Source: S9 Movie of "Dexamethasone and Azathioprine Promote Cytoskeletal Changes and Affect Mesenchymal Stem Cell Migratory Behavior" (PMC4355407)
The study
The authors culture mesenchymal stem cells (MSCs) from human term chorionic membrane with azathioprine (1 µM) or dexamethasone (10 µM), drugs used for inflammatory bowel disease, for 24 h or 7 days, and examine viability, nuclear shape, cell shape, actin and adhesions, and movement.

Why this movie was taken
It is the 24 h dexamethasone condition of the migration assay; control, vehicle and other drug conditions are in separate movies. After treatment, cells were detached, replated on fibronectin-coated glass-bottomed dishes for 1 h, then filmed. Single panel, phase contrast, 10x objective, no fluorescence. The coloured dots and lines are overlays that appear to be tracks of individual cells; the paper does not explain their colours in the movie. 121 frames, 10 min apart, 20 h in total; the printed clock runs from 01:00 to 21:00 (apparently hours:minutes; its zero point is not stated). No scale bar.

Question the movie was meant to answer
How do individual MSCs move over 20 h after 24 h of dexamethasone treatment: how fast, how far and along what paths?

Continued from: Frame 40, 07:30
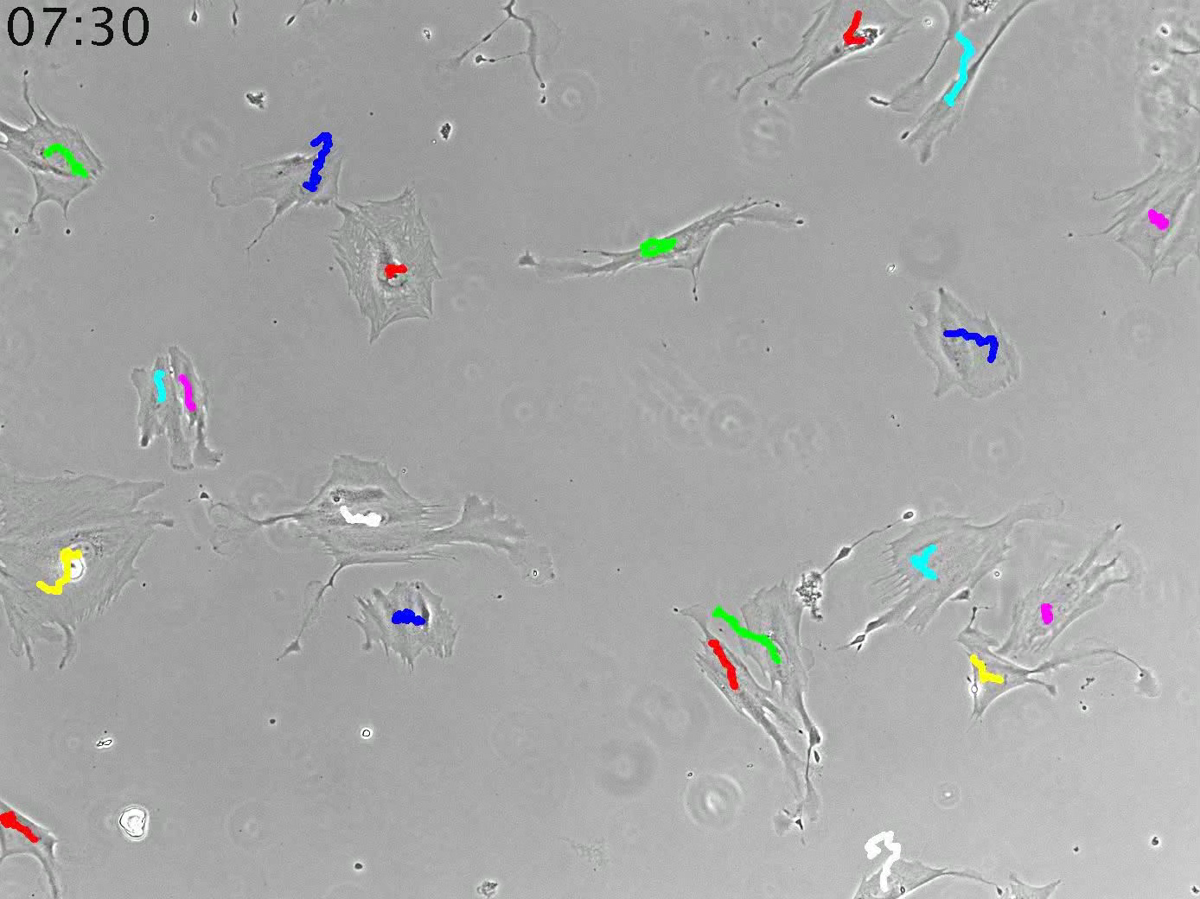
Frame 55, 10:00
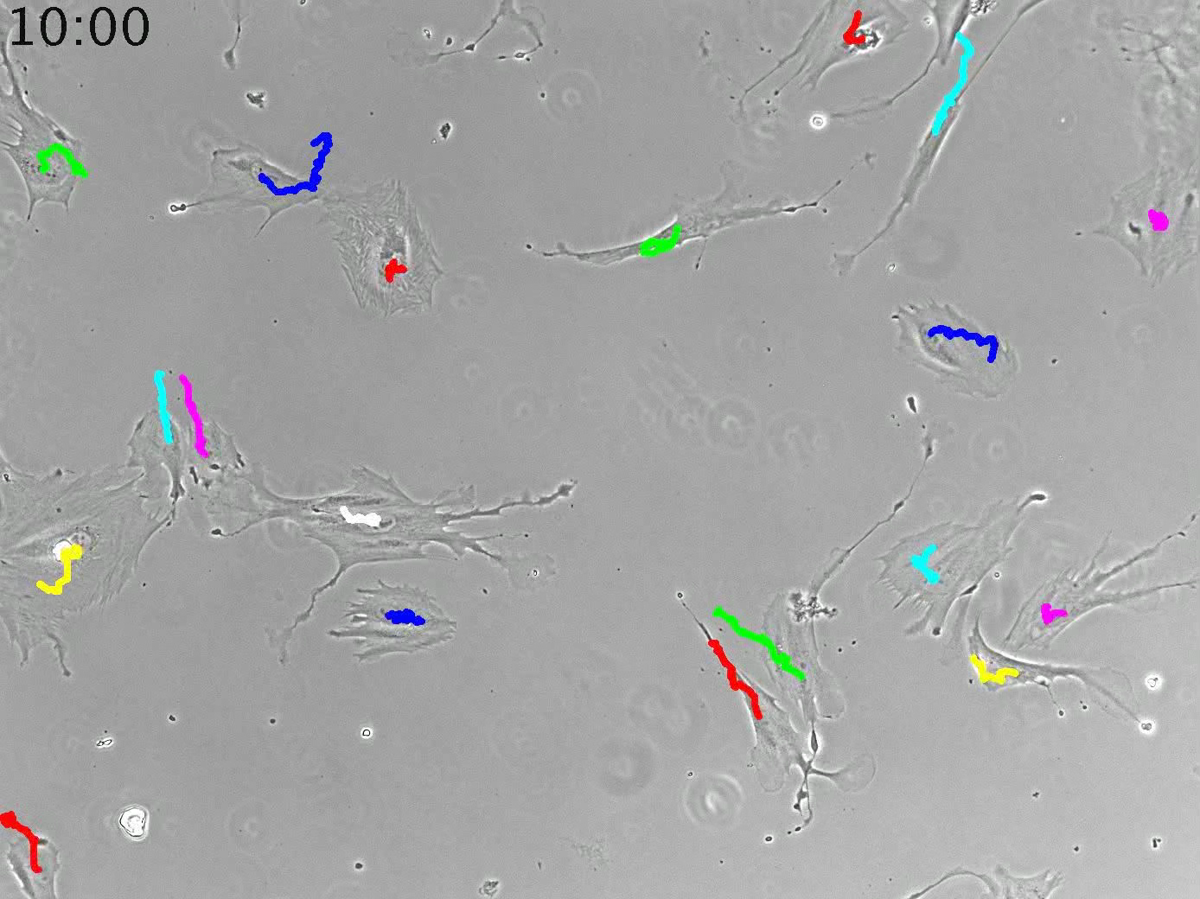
The daughters now show a complete migration cycle: both bodies advance steadily on nearly parallel paths, and their old upper ends draw in behind them. Their shared direction has therefore lasted well beyond respreading, though they begin to splay apart in front. They move into the gap between the largest and multi-pointed cells, where their processes appear to meet these neighbours. They broaden and fray rather than turn back, so contact inhibition is not an immediate rule here.

The cell beside the disc turns sharply and follows the side lamella it opened earlier. Its body keeps advancing as the lamella shrinks to a bead-tipped strand, probably pulled by adhesions already formed, while a tail still reaches the disc.

The central spindle, held in place for hours, starts lobes on its upper side at about 09:50, and its body shifts slightly toward them while its opposite end is still attached. A new front can thus begin to bias the body before the old anchor gives way.

The touching pair continues along its axis; the lower cell travels while its rear is only a thin, still anchored tail. The multi-pointed cell again splits its fan into strands and stays put, as does the disc. The lower-edge cell's track disappears, probably because its body left the field.

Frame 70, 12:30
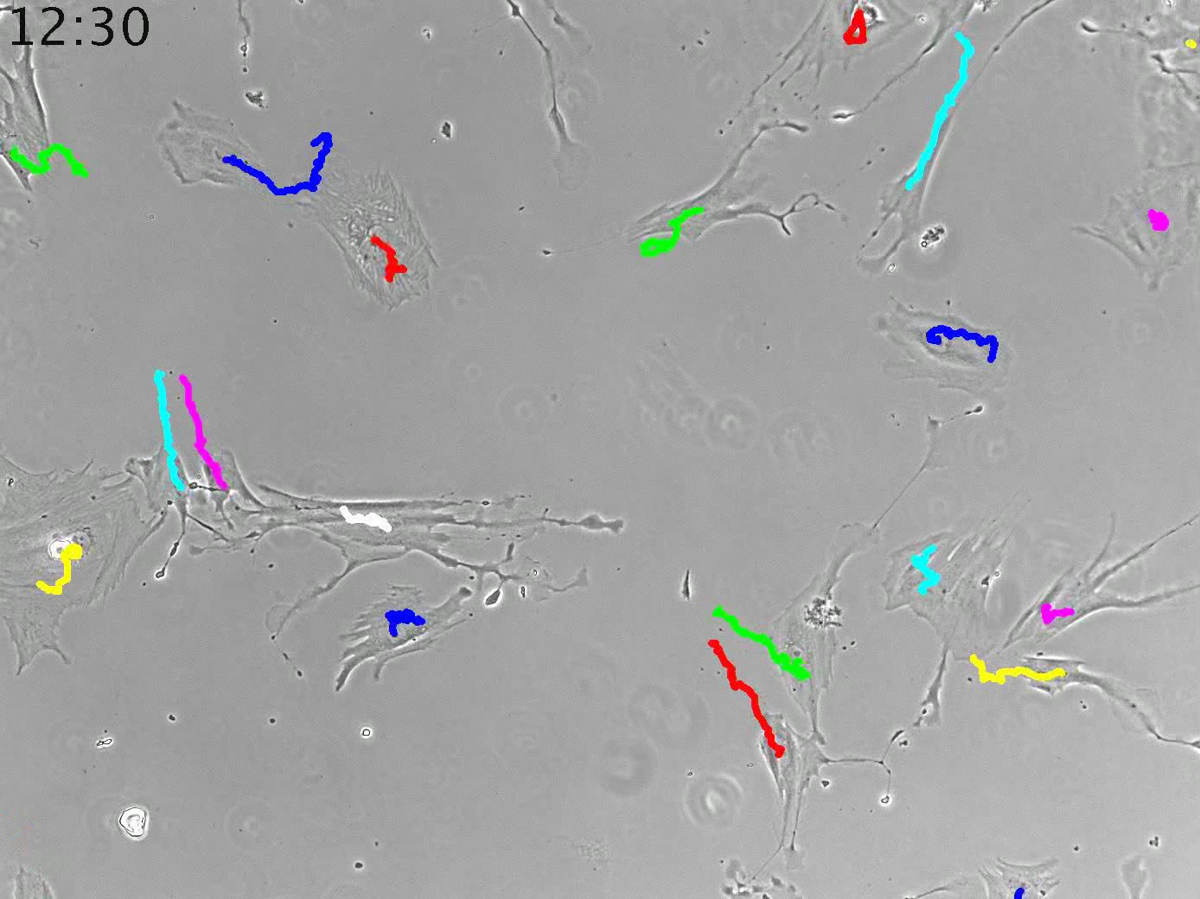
Losing a rear helps one cell to travel but slows with another, so rear release does not by itself decide who moves. The central spindle first extends its upper lobes into a second arm, and its body, already nudged that way, pauses. Its opposite end thins from about 11:10 and detaches by 11:50, leaving a speck, and only then does travel toward the new arms become sustained. That fits release of balanced traction, probably by myosin tension on the weaker adhesions.

In the touching pair, the lower cell was already moving before its tail broke at about 10:30, leaving a strand half a cell long on the substrate. Afterwards it slows and stops by about 12:20, held between a new side arm and a front that meets fans from a cell at the lower margin. Its partner, stretched toward a distant anchor, also nearly stops.

The cell beside the disc replaces its bead-tipped strand with a new lamella, extends it, then partly withdraws it, yet its body keeps advancing. The disc finally elongates and shifts its centre toward this neighbour, perhaps pulled through their contact or polarising by itself.

The daughters keep their pace as they wedge between the largest and multi-pointed cells, though their fronts thin into branched strands.

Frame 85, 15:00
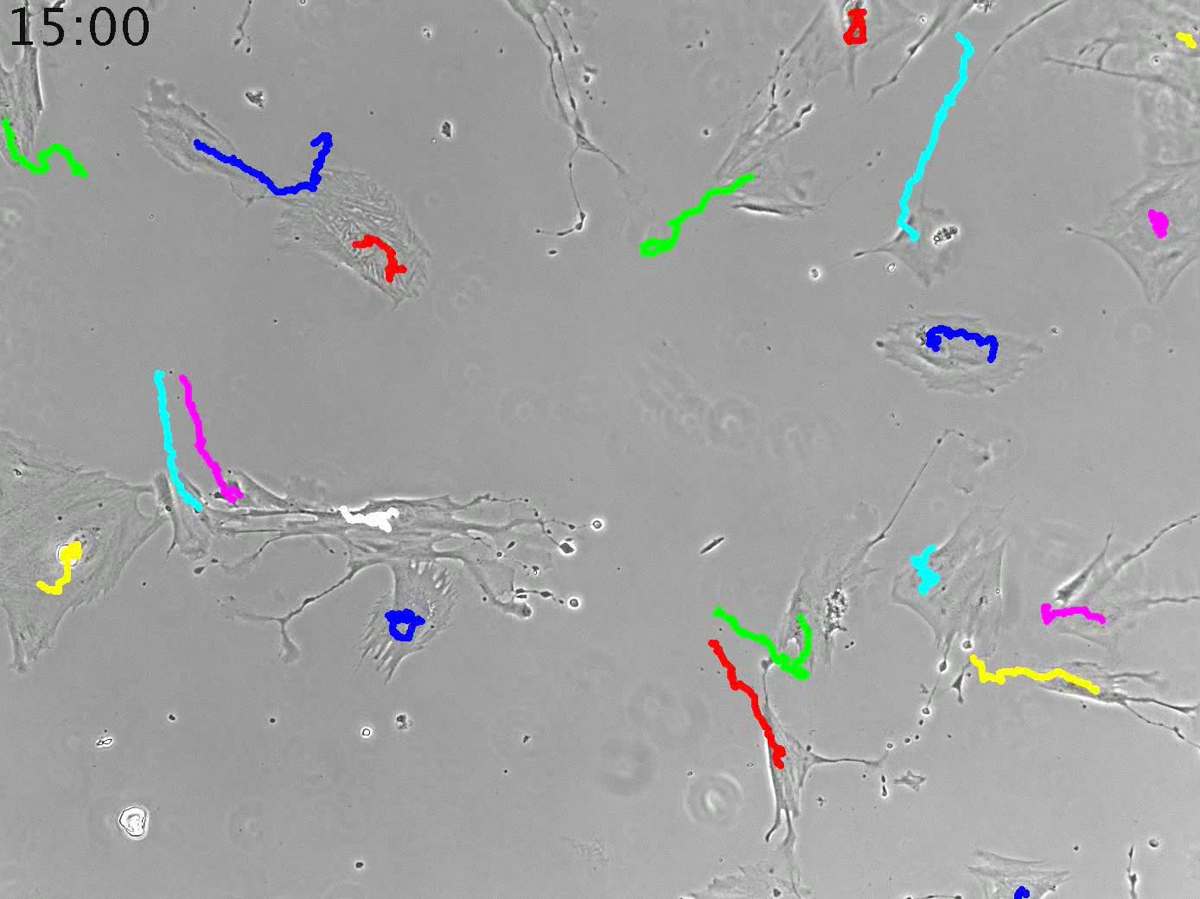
Rear release can throw a body forward, but it does not guarantee sustained travel. The elongated cell at the upper right loses its long tail around 13:20–13:40 and its body slides forward faster than before, then it shortens into a many-cornered cell and slows. Tail recoil probably helps pull the body up, but without a dominant front, polarity is lost.

The upper cell of the touching pair reverses. It keeps rebuilding its process toward the distant anchor, and its slow drift that way quickens after about 14:10 as its lower extension draws in. This suggests that traction there finally won. Its partner, still stretched, hardly moves.

The central spindle keeps following its upper arms as its side arm withdraws. The daughters now slow markedly, to roughly half their earlier pace or less, and begin to bend along the multi-pointed cell rather than cross it, consistent with crowding and deflection by contact. That cell's tips pull back into beaded strands, leaving rounded remnants, yet its body holds and it regrows small fans. The disc creeps after its departing neighbour, so pulling through contact remains possible but unproven.

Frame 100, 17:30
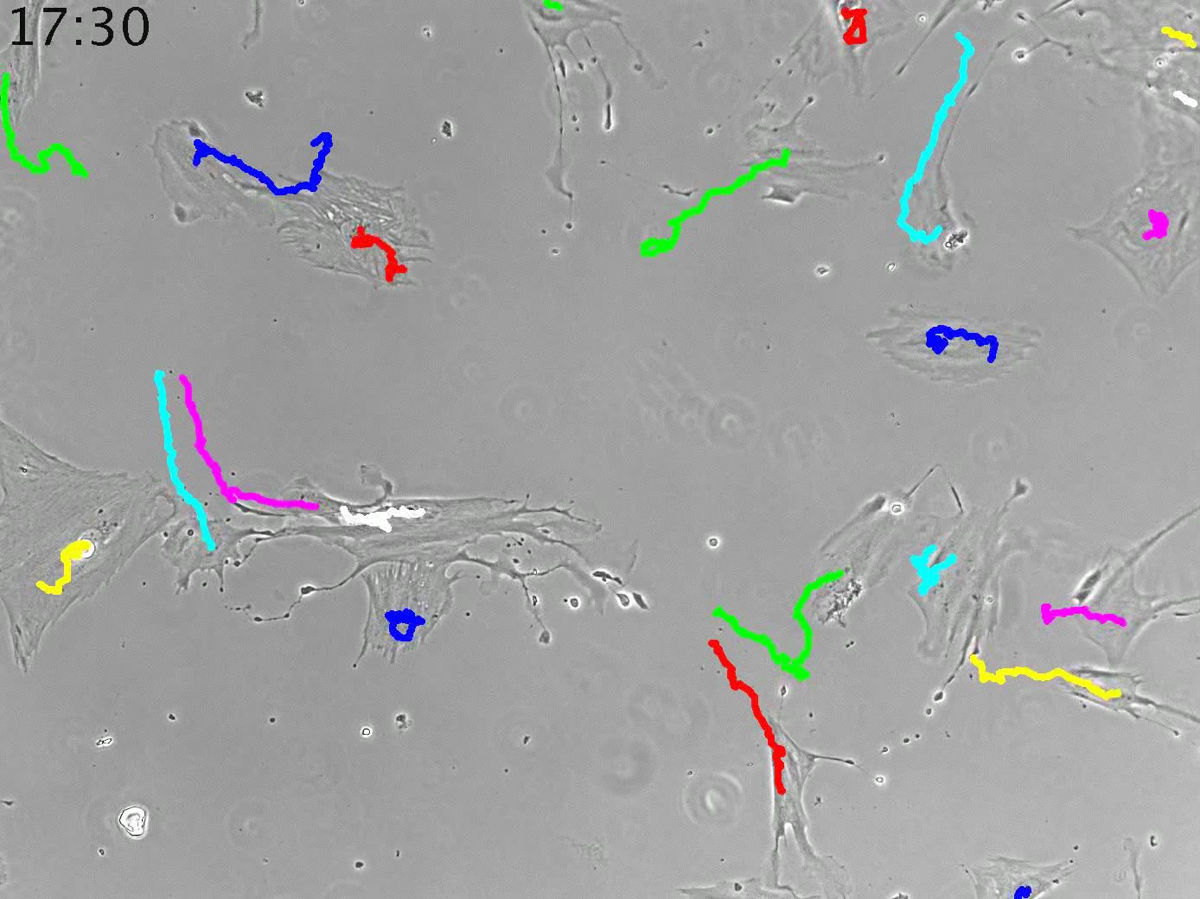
Contact and anchorage are now redirecting cells, and the sister pair finally diverges. One daughter glides along the multi-pointed cell's upper edge, while the other continues down into the gap beside the largest cell and fans out there. Their shared direction was therefore not fixed by division. Probably each follows whatever free substrate or cell border its front meets.

The touching pair has also separated. The upper cell keeps moving toward its distant anchor as that process shortens, at about the pace it had while its partner's tail still reached toward it. The partner resumes slow travel the opposite way just as that upper tail draws in, at about 16:00, so loss of this anchor may have freed the lower cell rather than both.

The cell beside the disc has nearly stalled: it pushes out a paddle-tipped side process, withdraws it within about 30 minutes, then opens a broad lamella that curls into lobes. Competing fronts fit this pause. The disc creeps only slightly, so strong pulling remains unsupported.

The upper-right cell, recently depolarised, has grown a long process back along its earlier route, but its body only hooks sideways. The central spindle still advances.

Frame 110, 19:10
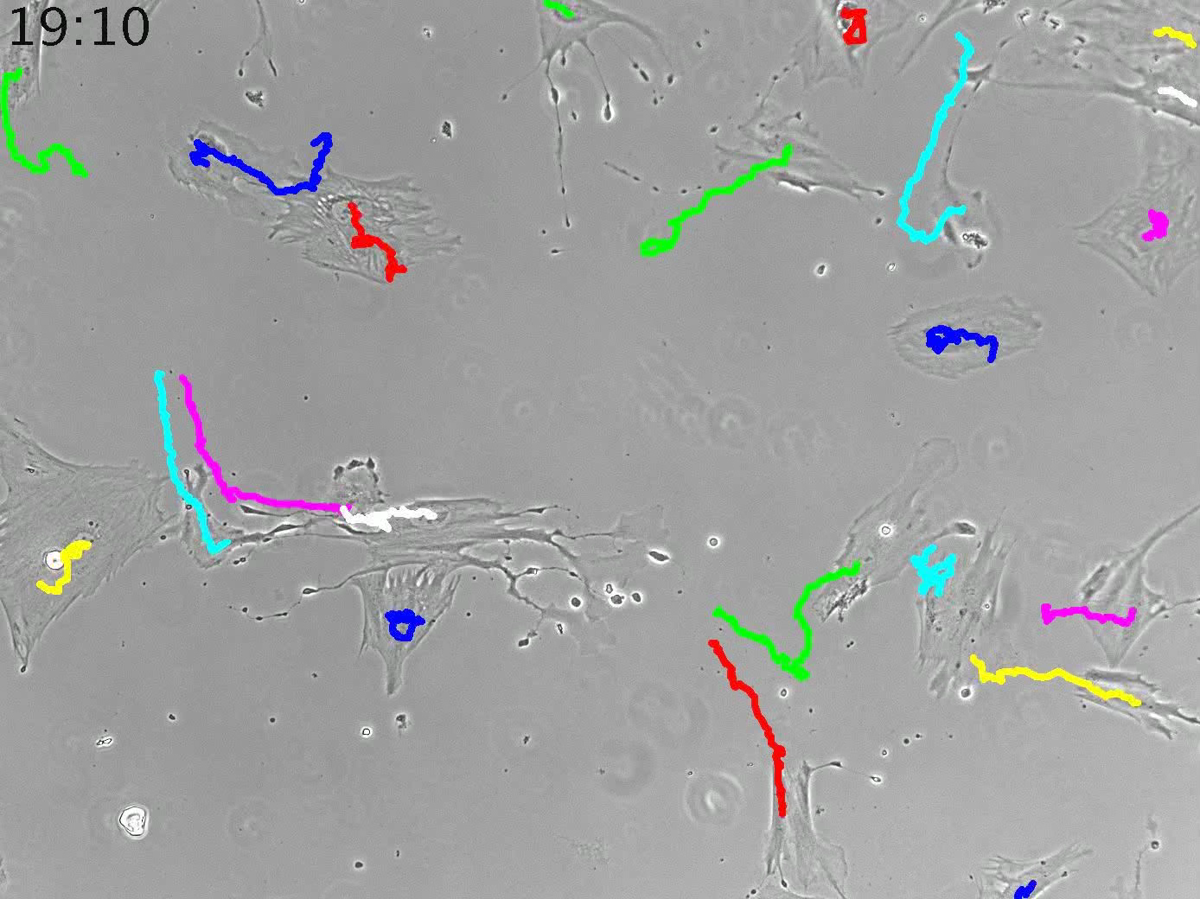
Movement is now uneven: most cells remodel their edges and creep, while a few keep travelling. The upper cell of the former touching pair still leads in one direction: it narrows its front to a spike, then re-forms a broad, rounded lamella from the same end while its body creeps after. This probably reflects a switch from bundled to branched actin at a persistent front. Its former partner slides steadily the other way.

The central spindle has stalled. One arm reaches the edge of the upper-right cell by about 17:50, stays there for some 40 minutes, then draws back and leaves a gap, consistent with repulsion after contact. The upper-right cell meanwhile shrinks its side lamella and hooks its body away from that arm, still only loosely toward the base of its own long process. From about 18:50 that process is met by one from a cell at the right margin, so it no longer ends on free substrate.

The disc advances while its neighbour stays almost still, so active towing by a moving leader looks less likely. The daughter beside the largest cell loses its fan and turns along the multi-pointed cell. Its sister's body follows the same border, but its front is beginning to spread off it.

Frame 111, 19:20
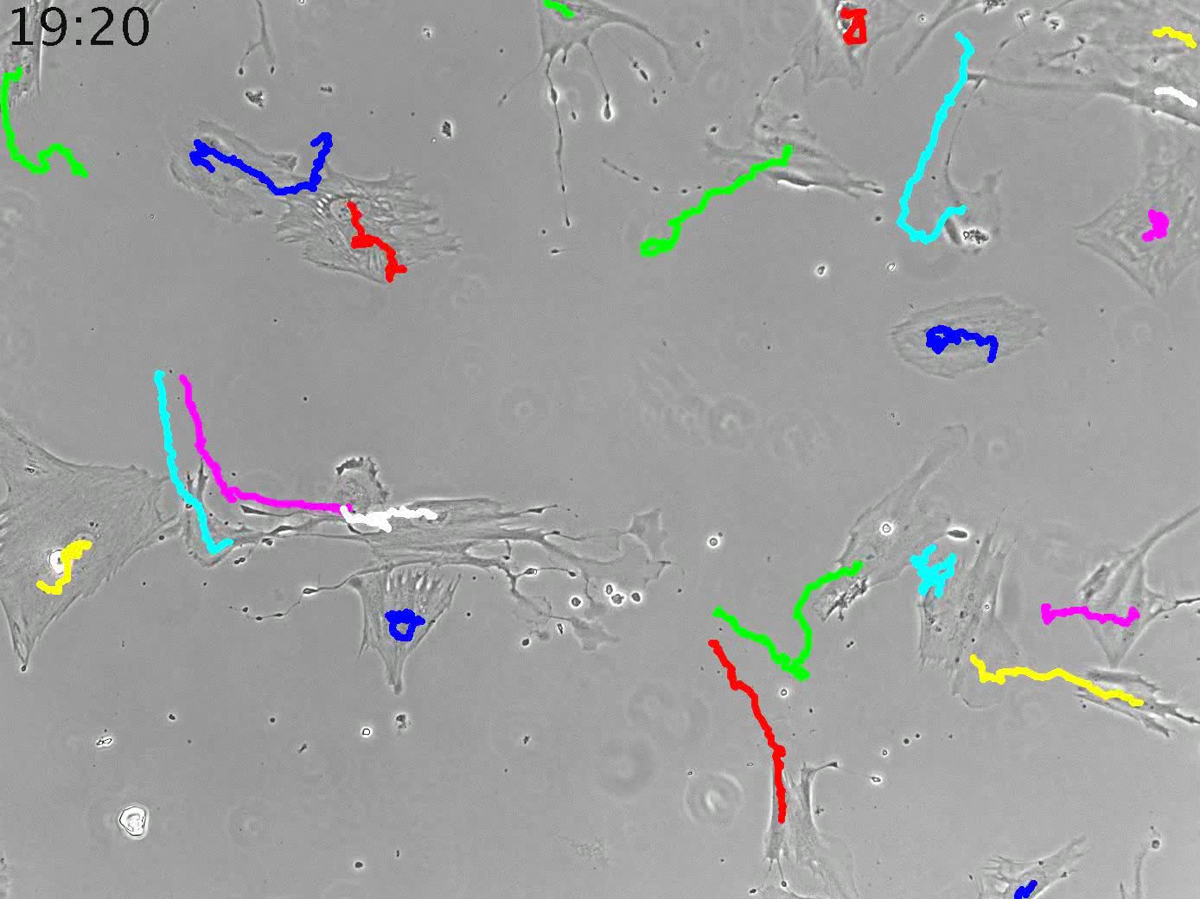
Protrusion is again outpacing travel: several cells open new lamellae within these ten minutes, but their bodies barely shift. In the group of three, the cell whose tangled track has stayed near its start pushes a smooth, thin sheet from its lower side and flank, where a narrow process stood before. This speed fits a burst of branched actin assembly, but whether adhesions will hold the sheet is unknown. The multi-pointed cell likewise re-forms thin fans on its beaded strands, so these thin branches are not simply dying remnants and can restart protrusion.

The upper cell of the former touching pair draws in its side process, whose dark tip condenses into a compact, bright-edged bead, probably a tip that has let go of the substrate and is thickening as it retracts. Its main front narrows from a rounded lamella while reaching slightly further, so it alternates between broad and narrow forms along one axis. Losing a competing arm could help keep that direction, but its track has not yet lengthened noticeably.

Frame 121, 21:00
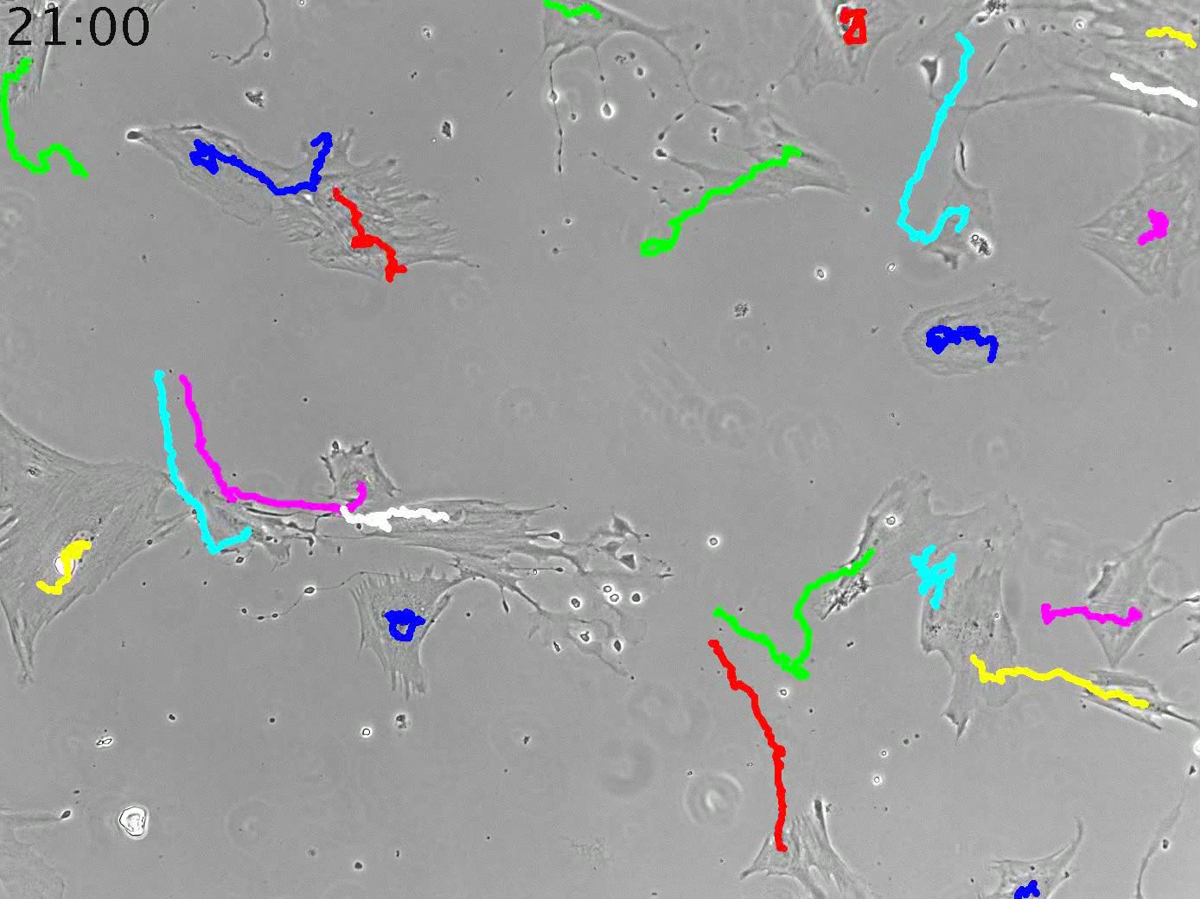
The cells end the film still remodelling their edges faster than most of them travel, and the daughters no longer share a route. One daughter turns sharply off the multi-pointed cell's edge, its body following a several-cornered front onto free substrate, while its sister creeps along the border. Edge-following was therefore temporary for the first.

The multi-pointed cell's re-formed fan collapses within about 20 minutes, leaving a compact remnant; small lobes later sprout from its strands as the body edges forward. The former pair's upper cell loses its far-reaching spike and rebuilds a broad lamella nearer the body, which still inches ahead, probably on adhesions that outlast the tip. The disc creeps on; its neighbour extends a pointed front away from it but barely moves.

A cell entering from the right margin travels clearly along its long process, which now joins the long process of the upper-right cell. That process thins to a strand, and in the last half hour the upper-right body turns back from it and opens a lamella on its far side, so the long process did not win. Over 20 h, paths range from tight tangles to directed runs with sharp turns or reversals. Whether dexamethasone shaped that spread requires the control movies.

